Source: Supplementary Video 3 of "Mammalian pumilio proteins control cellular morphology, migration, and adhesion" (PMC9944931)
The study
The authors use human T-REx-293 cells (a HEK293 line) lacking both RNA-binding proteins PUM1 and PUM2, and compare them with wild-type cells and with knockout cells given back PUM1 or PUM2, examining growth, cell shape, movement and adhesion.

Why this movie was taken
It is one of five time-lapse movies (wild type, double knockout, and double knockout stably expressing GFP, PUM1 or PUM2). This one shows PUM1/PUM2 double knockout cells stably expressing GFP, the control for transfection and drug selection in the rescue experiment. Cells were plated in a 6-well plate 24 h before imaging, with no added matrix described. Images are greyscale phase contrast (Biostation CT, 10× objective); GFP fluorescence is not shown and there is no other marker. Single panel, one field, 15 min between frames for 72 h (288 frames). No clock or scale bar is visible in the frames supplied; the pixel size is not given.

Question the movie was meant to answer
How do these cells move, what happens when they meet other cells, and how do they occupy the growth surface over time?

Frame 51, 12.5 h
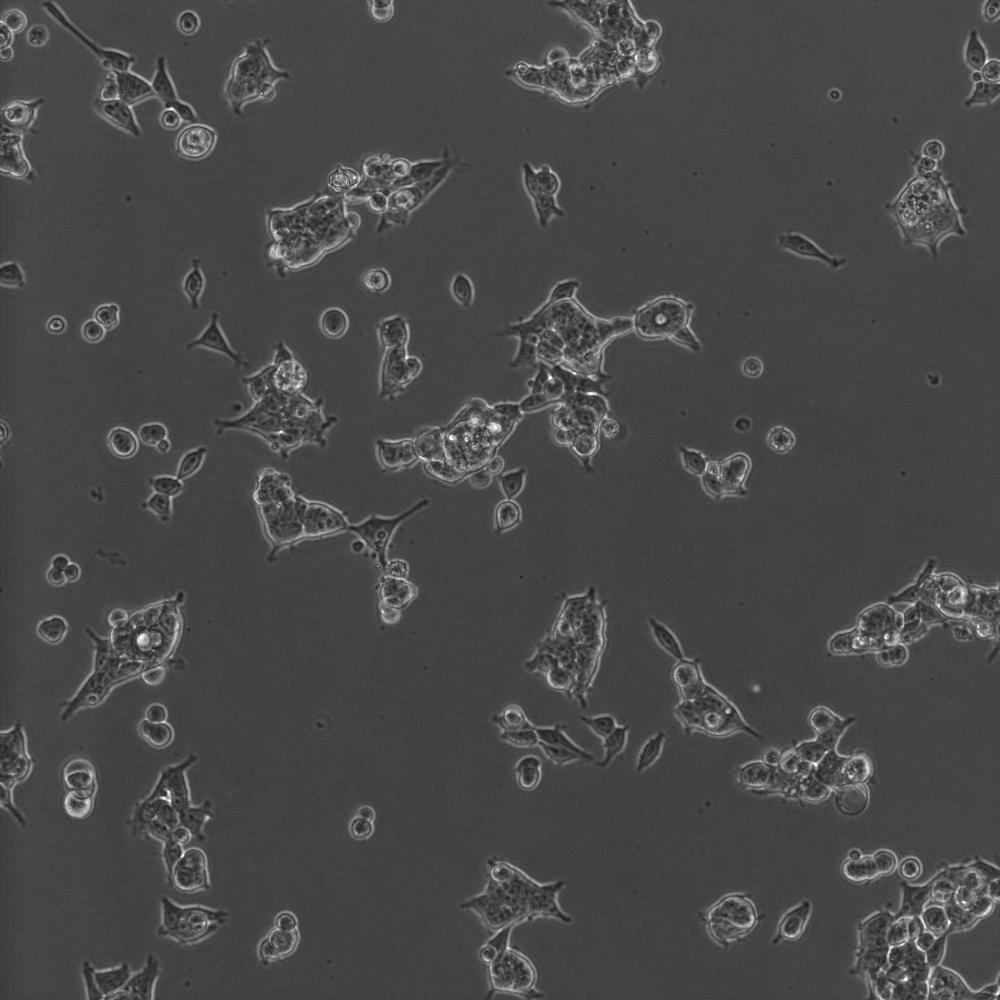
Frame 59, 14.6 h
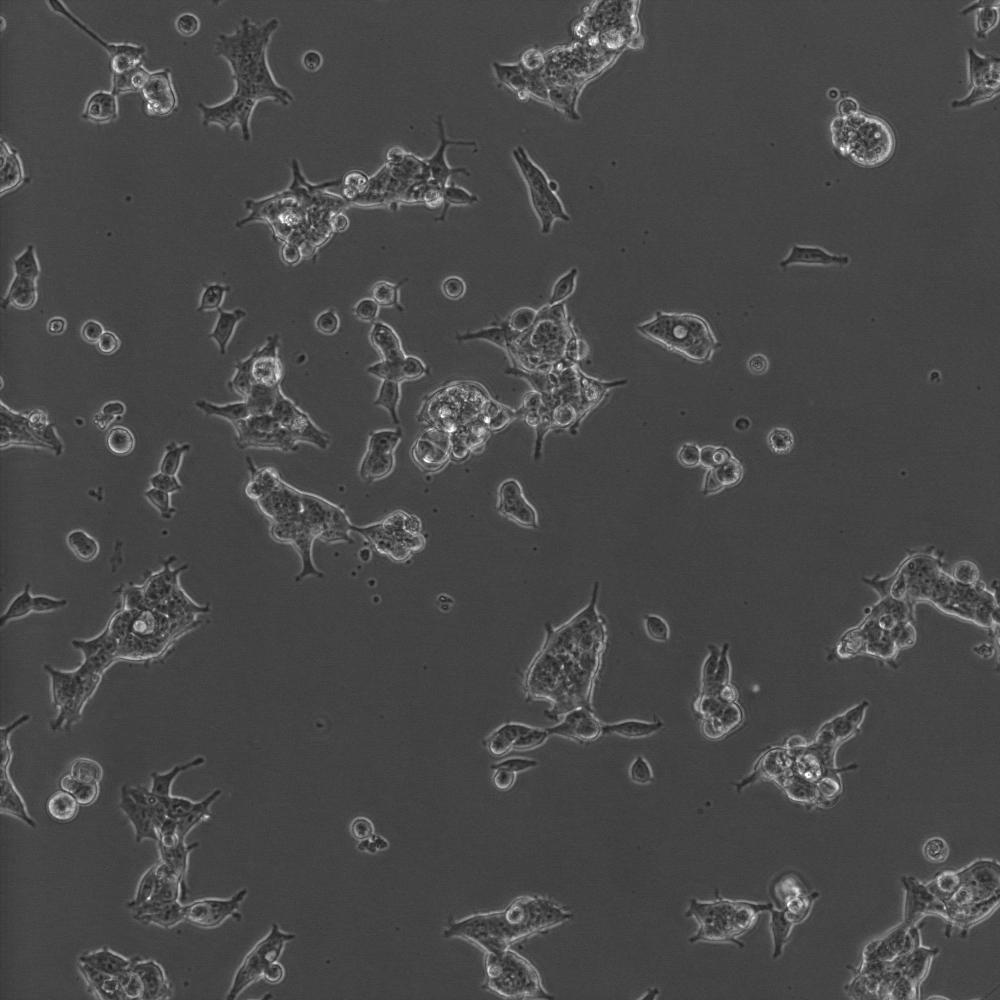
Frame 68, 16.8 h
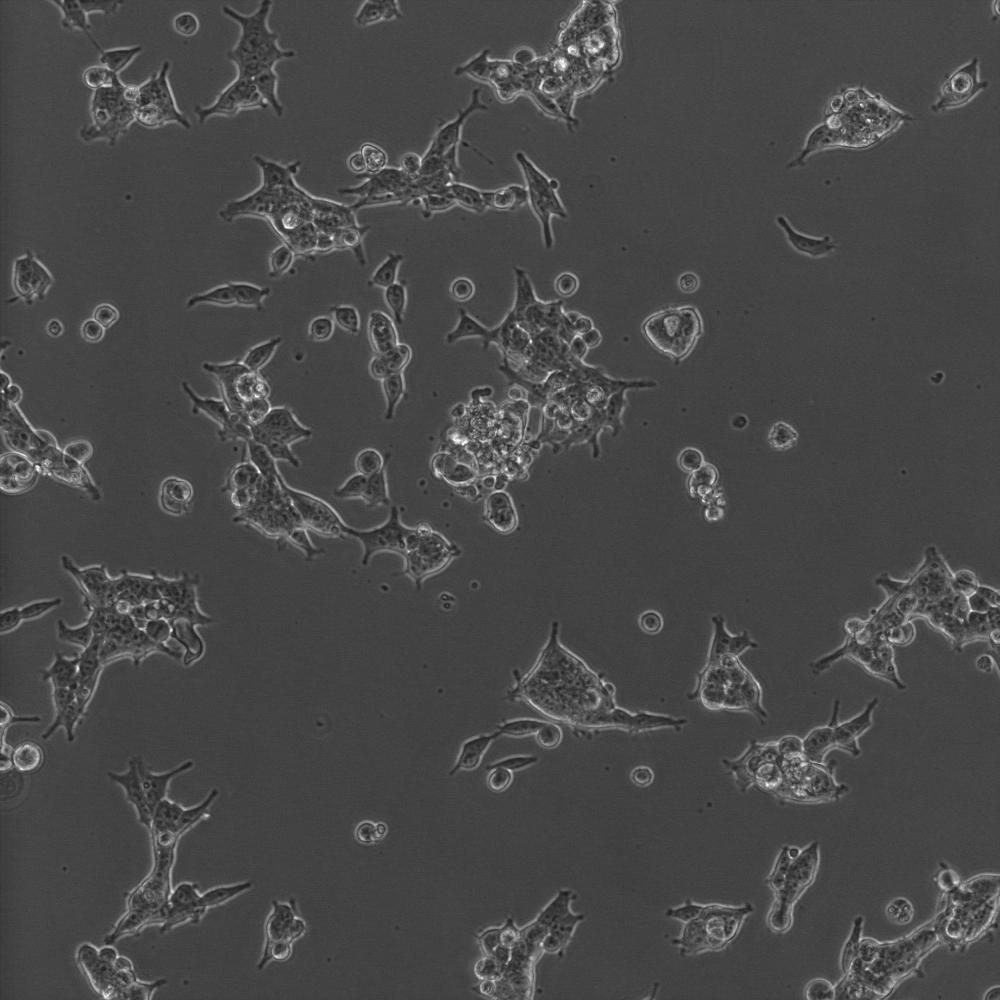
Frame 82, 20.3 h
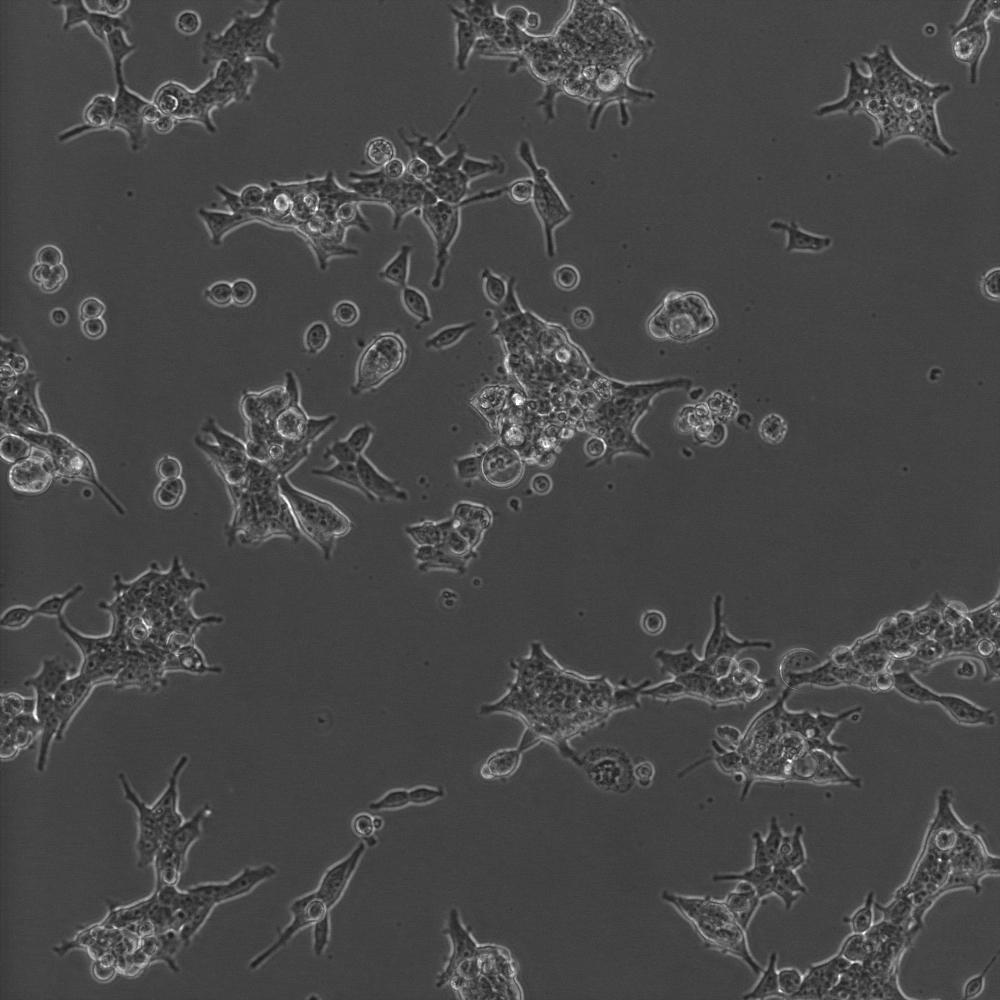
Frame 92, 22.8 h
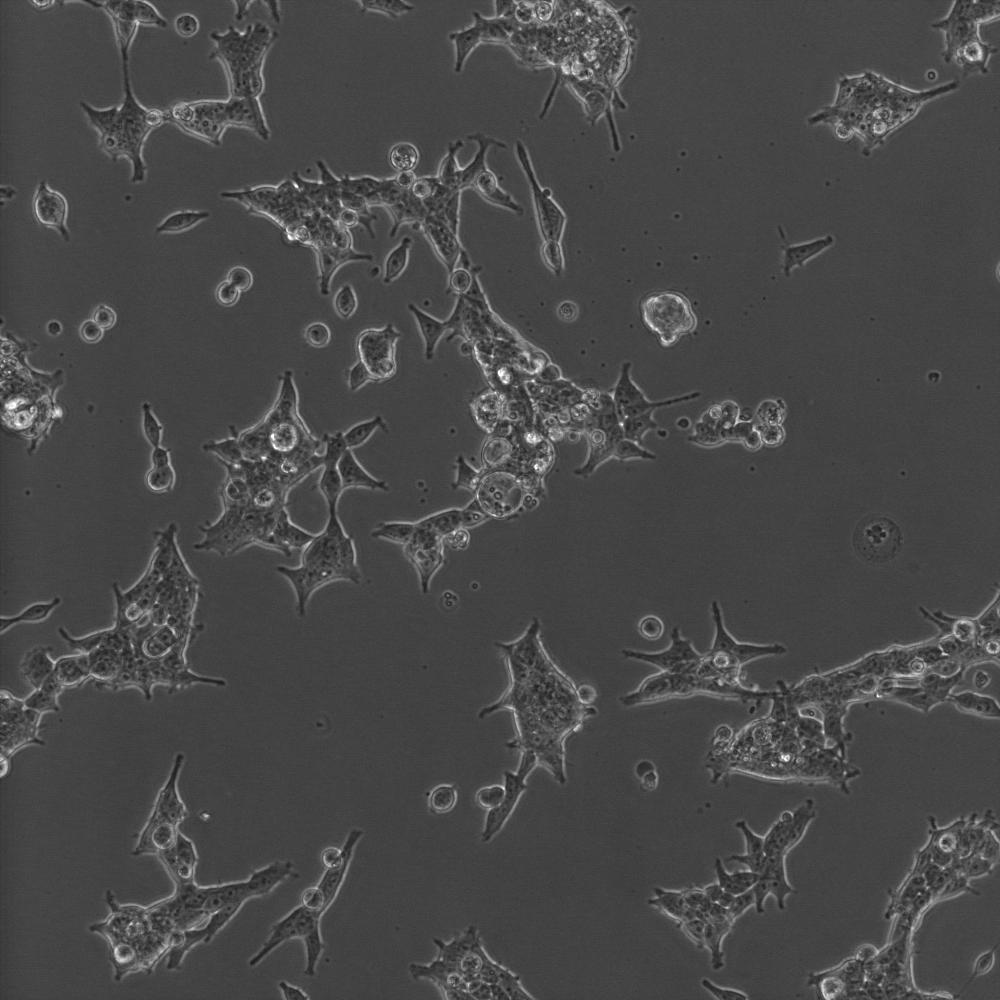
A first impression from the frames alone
Islands crowd internally while bare plastic beside them stays empty. Seen: the interiors of the islands become finely packed with small, closely spaced cells between about 25 and 64 h, yet wide empty areas directly beside them persist to 72 h and coverage ends near half the field. Few cells leave an edge and disperse. Inference: growth goes into density and perhaps layering rather than area, as expected if cell-cell cohesion and edge contraction outcompete substrate spreading. This makes a pure slow-proliferation account of poor filling incomplete. A thick or multilayered island would also make covered area a poor proxy for cell number.

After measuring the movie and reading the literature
Mutant cell islands: lasting gaps, modest internal crowding
Human cells lacking two Pumilio proteins gather into islands and leave wide bare gaps for three days, as the authors already report, but the islands in this film still doubled in area and their insides became only modestly finer in texture, so growth was not simply swapped from area into density.

The first reader saw islands filling with small, tightly packed cells while the plastic beside them stayed empty, and inferred that growth goes into density rather than area. The decisive test, counting nuclei inside islands, cannot be done here: the movie has no nuclear marker and the outlines could not be separated by eye. Layering is equally untested.

The gaps are real. Coverage starts at 0.196, is flat for about 12 h and reaches 0.441 at 72 h, or 0.41-0.475 under other masks. Wild type reaches 0.996 and the PUM1 and PUM2 rescues 0.837 and 0.776; the parent knockout also stays open, at 0.574. Single-cell-sized objects fall from 37 to 7 by frame 103 as islands merge. The bare ground is not untouched: of ground over 40 px from any cell at 25.6 h, 61% is later visited by cells, yet 76% is bare at the end.

Crowding is weaker than it looks. Interior texture fines by about 8%, in 3 of 4 quadrants, which calibration makes perhaps 1.1-1.4-fold in density, imprecisely. Compared at equal coverage near 0.44, interiors are finer in 2 of 2 knockout movies than in 3 of 3 movies of cells with a Pumilio protein, with no overlap among quadrants; near 0.25 the lines overlap. Against reading this as packing, wild type is also fine-textured when sparse and when confluent, and the lines reach equal coverage at different times.

The paper's counts give a second, conflicting check. GFP cells rise about 3.3-fold over the matching period, by eye from Fig 1C with broad errors, while coverage here rises 2.25-fold. In the parent knockout, cells rise about 3.5-fold and area 4.4-fold. So 1 of 2 knockout movies shows a shortfall, across different wells. "Density rather than area" is too strong.

The best account is lasting attachment between cells plus slow growth, with modest crowding as a consequence. That cause is inferred. It is also the authors' conclusion: cells do not detach, protruding peripheral cells remain bound, and slow growth cannot explain unfilled plates. They plot gap size, though my own gap measure did not separate this field from wild type, and they show that collagen IV or Matrigel closes the gaps.

What is left, in the parts of the paper read, is packing within clusters and number against covered area. That is a small and uncertain addition. Nuclear counts at equal coverage and equal age across the five lines would settle it.

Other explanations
1. Slow proliferation alone: about 10%. For: GFP counts are lowest; area grows slowly. Against: the authors report that prolonged culture does not fill the plate, and that rescue reduces gaps while growth stays slow; finer interior at equal coverage. Probably contributes.
2. Growth mainly into density or layers, little into area (first reader): about 15%. For: the GFP count-area comparison; finer interior at equal coverage in 2 of 2 knockout movies. Against: area more than doubles; the early-to-late change is modest and absent in 1 of 4 quadrants; the parent knockout count-area comparison reverses. Bright rounded cells sit on islands but no stack exists.
3. The texture difference reflects time in culture, cell flatness, granularity or plane of focus and not packing: about 40% as the reason for the fining, and compatible with the best explanation. For: wild-type values above, weak calibration, unequal times. Against: rescaling by 0.85 or less does lower the half-width, and the PUM2 late interior stays coarser.
4. Imaging artefact (repeats, focus loss, drift): under 5%; background steady, no repeats, jitter of a few pixels.

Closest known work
PMC9944931 (opened; source) is the nearest: same lasting clusters, persistent gaps and rejection of slow growth alone. Left as new: only the finer interior texture at equal coverage and the count-against-area comparison, both uncertain. PMC8786814 (opened at selected passages): theory in which traction against contractility decides whether a cohesive monolayer spreads or retracts; same general idea as the reader's cohesion/contraction account, but no Pumilio, and proliferation is neglected. Seen only as search openings: PMC11378474, review of compression in wetting or de-wetting epithelia; PMC4260842, confluency and cell density from phase contrast; PMC13316624, HEK293 aggregation screen in suspension. Searches for other Pumilio adhesion work returned only the source as a direct match.

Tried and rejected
Blob density as a cell count: rejected; rescaling shows it barely responds below about 1.5-fold. Blinded interior windows: outlines not separable, no count given. Uncorrected pixel persistence (83% of finally bare pixels ever covered): replaced by jitter-corrected, distance-limited figures. Mean gap size near coverage 0.44 did not separate this GFP field from wild type (17,846 against 21,366 px), so the paper's Fig 4C contrast is not reproduced by one field; small enclosed holes and the border affect it. Texture change as evidence specific to knockouts: rejected, since wild type also has fine texture when sparse and when confluent. The first segmentation run timed out; PUM2 texture, missed in a check, was added in a check.

